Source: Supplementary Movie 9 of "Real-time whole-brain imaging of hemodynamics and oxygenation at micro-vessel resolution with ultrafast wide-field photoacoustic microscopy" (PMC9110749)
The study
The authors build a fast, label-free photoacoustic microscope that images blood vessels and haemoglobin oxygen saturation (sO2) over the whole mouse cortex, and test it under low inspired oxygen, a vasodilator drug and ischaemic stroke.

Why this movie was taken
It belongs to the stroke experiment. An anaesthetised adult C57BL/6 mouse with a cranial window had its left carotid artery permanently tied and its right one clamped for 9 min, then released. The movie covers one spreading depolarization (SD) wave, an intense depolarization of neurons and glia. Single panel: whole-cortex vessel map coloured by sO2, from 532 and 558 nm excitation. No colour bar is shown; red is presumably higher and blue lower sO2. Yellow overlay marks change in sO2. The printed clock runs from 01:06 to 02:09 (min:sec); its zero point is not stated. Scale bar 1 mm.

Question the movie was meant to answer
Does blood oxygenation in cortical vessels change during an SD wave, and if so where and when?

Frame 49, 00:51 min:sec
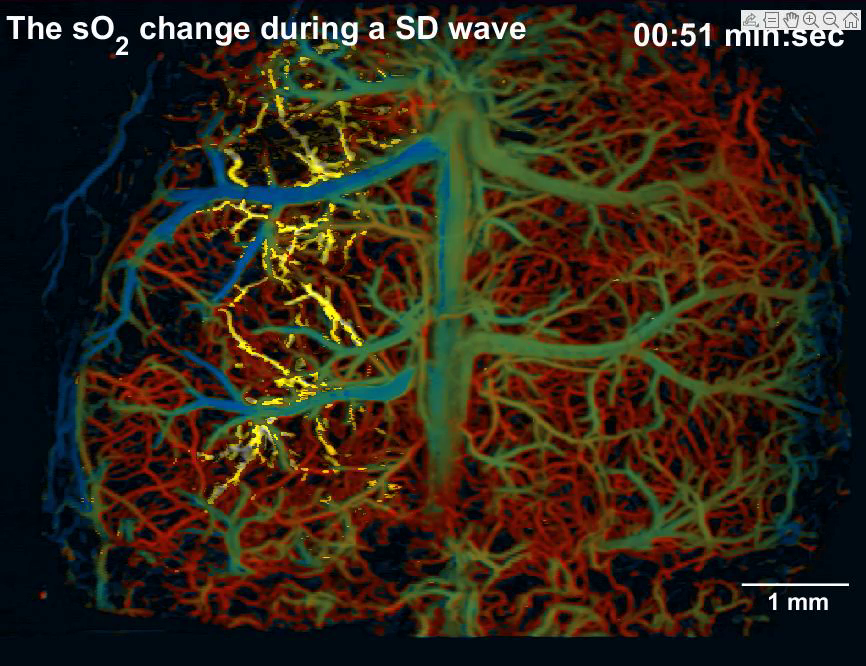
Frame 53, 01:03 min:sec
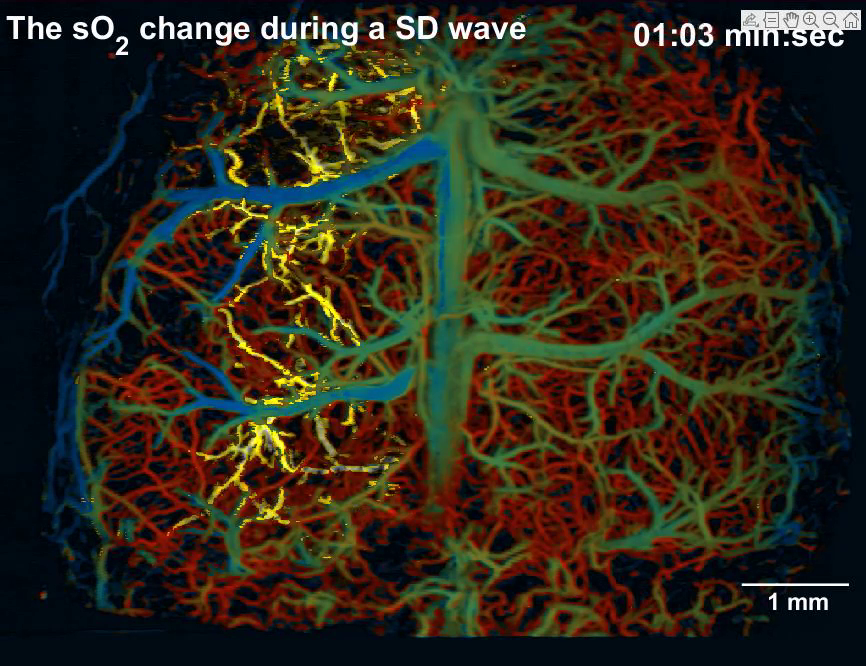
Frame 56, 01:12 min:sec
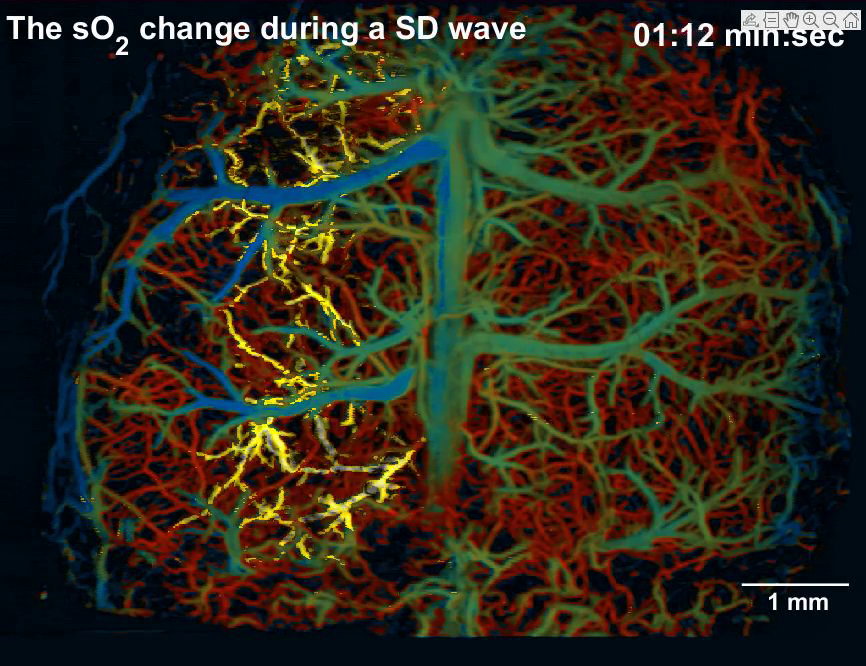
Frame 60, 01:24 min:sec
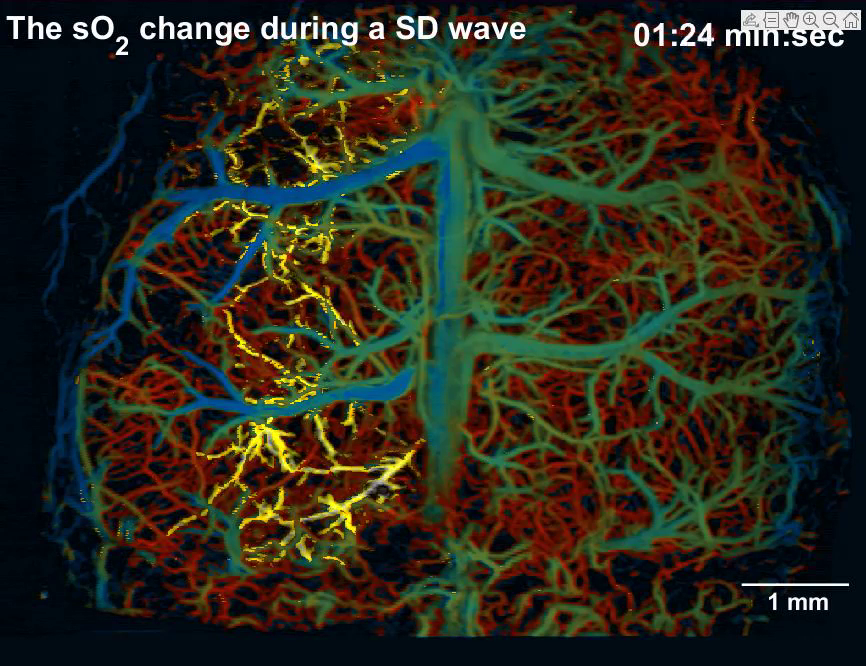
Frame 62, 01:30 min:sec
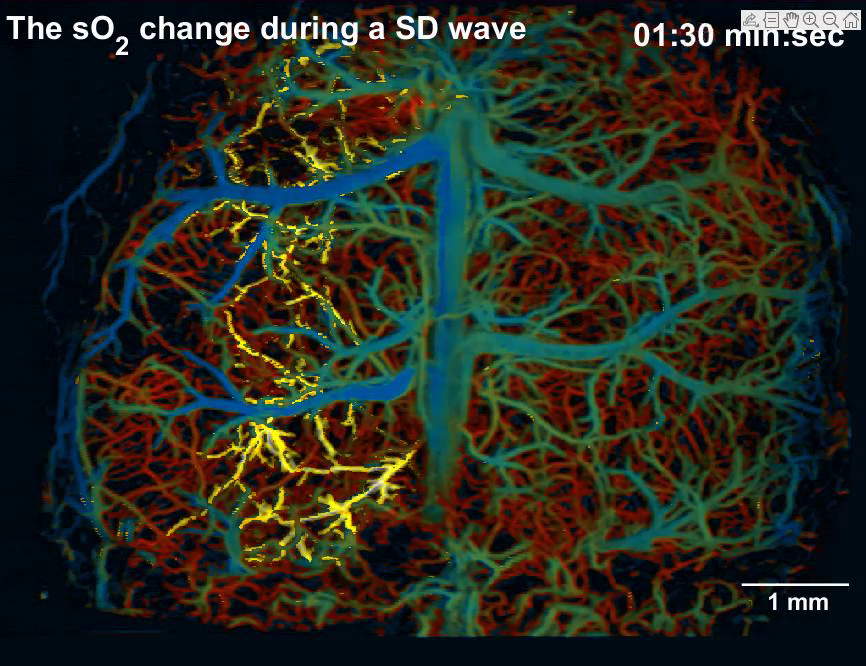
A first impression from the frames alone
A small cortical patch appears to gain sO2 after the wave while veins in both hemispheres lose it. Seen: a patch roughly half a millimetre across becomes more conspicuously high in apparent sO2 from about frames 49-50 and stands out most in frames 62-75, as sinus and opposite veins desaturate. It lies beside territory marked by about 01:00 that began losing marks by 01:12. Inference: this could be a local flow rebound, reduced oxygen use in depressed tissue, or redistribution of blood toward a briefly affected area. Global drift toward lower sO2 would not produce a local rise, though spectral bias as vessel signal falls could. The notes describe recovery only as fading overlay, not as an overshoot.

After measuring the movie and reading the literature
Patch regains oxygen as other cortex loses it
In one mouse with a stroke, a small patch of cortex lost apparent blood oxygenation as a depolarization wave passed and then returned to about its earlier high level, while most of the imaged cortex was losing oxygen; this contrast appeared after only two of the five waves.

The question is whether a patch of small vessels beside the sagittal sinus gains oxygen after a spreading depolarization. Two tests go against a gain that belongs to the wave. The absolute rise is close to nil: +0.004 on a colour-derived sO2 scale against the first frames, or zero with the strictest mask, below the patch's own earlier swings. And the contrast with other cortex does not recur reliably: it appears after 2 of 5 waves in Movie 6, one of which may be the same wave.

What is seen in Movie 9 is still more than noise. The patch pales as the wave reaches it, with red pixels falling to 31% at frame 52, close to the moment at which the first reader placed the start of the gain, and then reddens to 68% at frame 70, against 60% at frame 10. Meanwhile the median of 104 cortical tiles lost 0.073. Among 98 tiles matched for starting redness, one equalled its sO2 change and none its brightness. Its 532-nm signal rose 5-9%, so falling signal did not produce this particular divergence.

Movie 6 supplies the context. The patch climbed during reperfusion, before the first wave. Each of five waves made it dip and it returned to about the same plateau. It stood apart after the second and fourth waves, when other cortex fell; after the first and third it behaved like the median tile, and after the fifth other cortex rose more. Before the stroke it was less red than five comparison regions, so it is not a permanently well-supplied site.

I therefore favour return to a reperfusion plateau, made conspicuous by a coinciding wider fall in oxygenation. That is an inference; the cause of the fall and the reason this patch escapes it are untested. Hyperaemia after constriction is less likely: matched 532-nm signal shows no consistent rise over the five waves. Lower oxygen use and spectral bias remain possible without flow, tissue pO2 or raw two-wavelength data.

The opened parts of the source describe constriction with hypoxia only, and the Fig. 5 change scale cannot show increases. Fig. S9 could not be opened. The nearest paper I opened, PMC12823744, already reports biphasic and hyperaemic transients in focal ischaemia. What is left as new is one patch in one mouse, diverging after two of five waves. I score it low.

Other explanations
1. Local hyperaemia after brief SD constriction. For: Movie 9 dip, then 532-nm rise of 5-9%. Against: in Movie 6 the matched 532-nm change after the five waves is 0.939, 1.011, 0.992, 1.017, 0.976, reached by 83/89, 36/90, 32/92, 6/90, 71/80 other tiles, and patch 532 declines over the series while its sO2 stays high. No flow data. About 20%.
2. Lower oxygen use in depressed tissue. Untestable here; should recur after every invading wave, but the divergence did so in 2 of 5. About 10%.
3. Measurement bias: nonlinear 558/532 calibration, Grueneisen heating, display limits, focus. Falling signal is excluded for Movie 9 only (532 rose); across Movie 6 falling 532 with steady high sO2 leaves spectral bias open. Red ceiling and overlay selection alone are disfavoured by matched, overlay-free pixels. About 10%.
A permanently well-supplied site is contradicted: before the stroke the patch was less red than five comparison regions (mean hue 0.317 against 0.108-0.184; low is high sO2).

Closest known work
PMC12823744 (opened, passages): nearest. Rat MCA occlusion, 90 SD flow transients, 18% biphasic (hypo- then hyperaemic), 49% hyperaemic. Same: SD in focal ischaemia with a fall then recovery or excess. Differs: point flow, rat, no sO2 map.
PMC9259535 (opened, passages): hypoperfusion, hyperaemia, oligaemia sequence, hyperaemia reduced by ischaemia; rat 2-vessel occlusion. No sO2 map.
PMC10454766 (opened, passages): mouse CSD, flow fall then hyperaemia; not stroke.
PMC9012276 (opened, passages): peri-infarct SDs in mice, not this response.
PMC10621965 (search opening only): modelled collateral redistribution, no SD.
PMC9110749: source, opened.
Left as new: only an sO2 picture of one patch diverging from matched cortex after 2 of 5 waves in one mouse.

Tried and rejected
My earlier draft favoured post-wave hyperaemia and said the patch resets after every wave while its surroundings do not. The per-wave matched test contradicts both: surrounding wave-marked tissue is unchanged after SD3 (0.565 to 0.565) and rises after SD5 (0.534 to 0.645). Right-hemisphere decline is not steady either; it rises after SD5 (0.492 to 0.574). Regressing regions on one another gave unstable residuals. Which SD Movie 9 shows is unsettled: colour matching favours the SD1-SD2 interval, 532-nm arrival times do not decide. Movie 6 was read every third frame, and its registration to Movie 9 has r 0.89. The mirror box holds more vein, so matched tiles are the control. Steps every 12 frames look like compression keyframes and are shorter than the trend. Needed and impossible here: raw 558/532 data, speckle flow, tissue pO2, other animals.

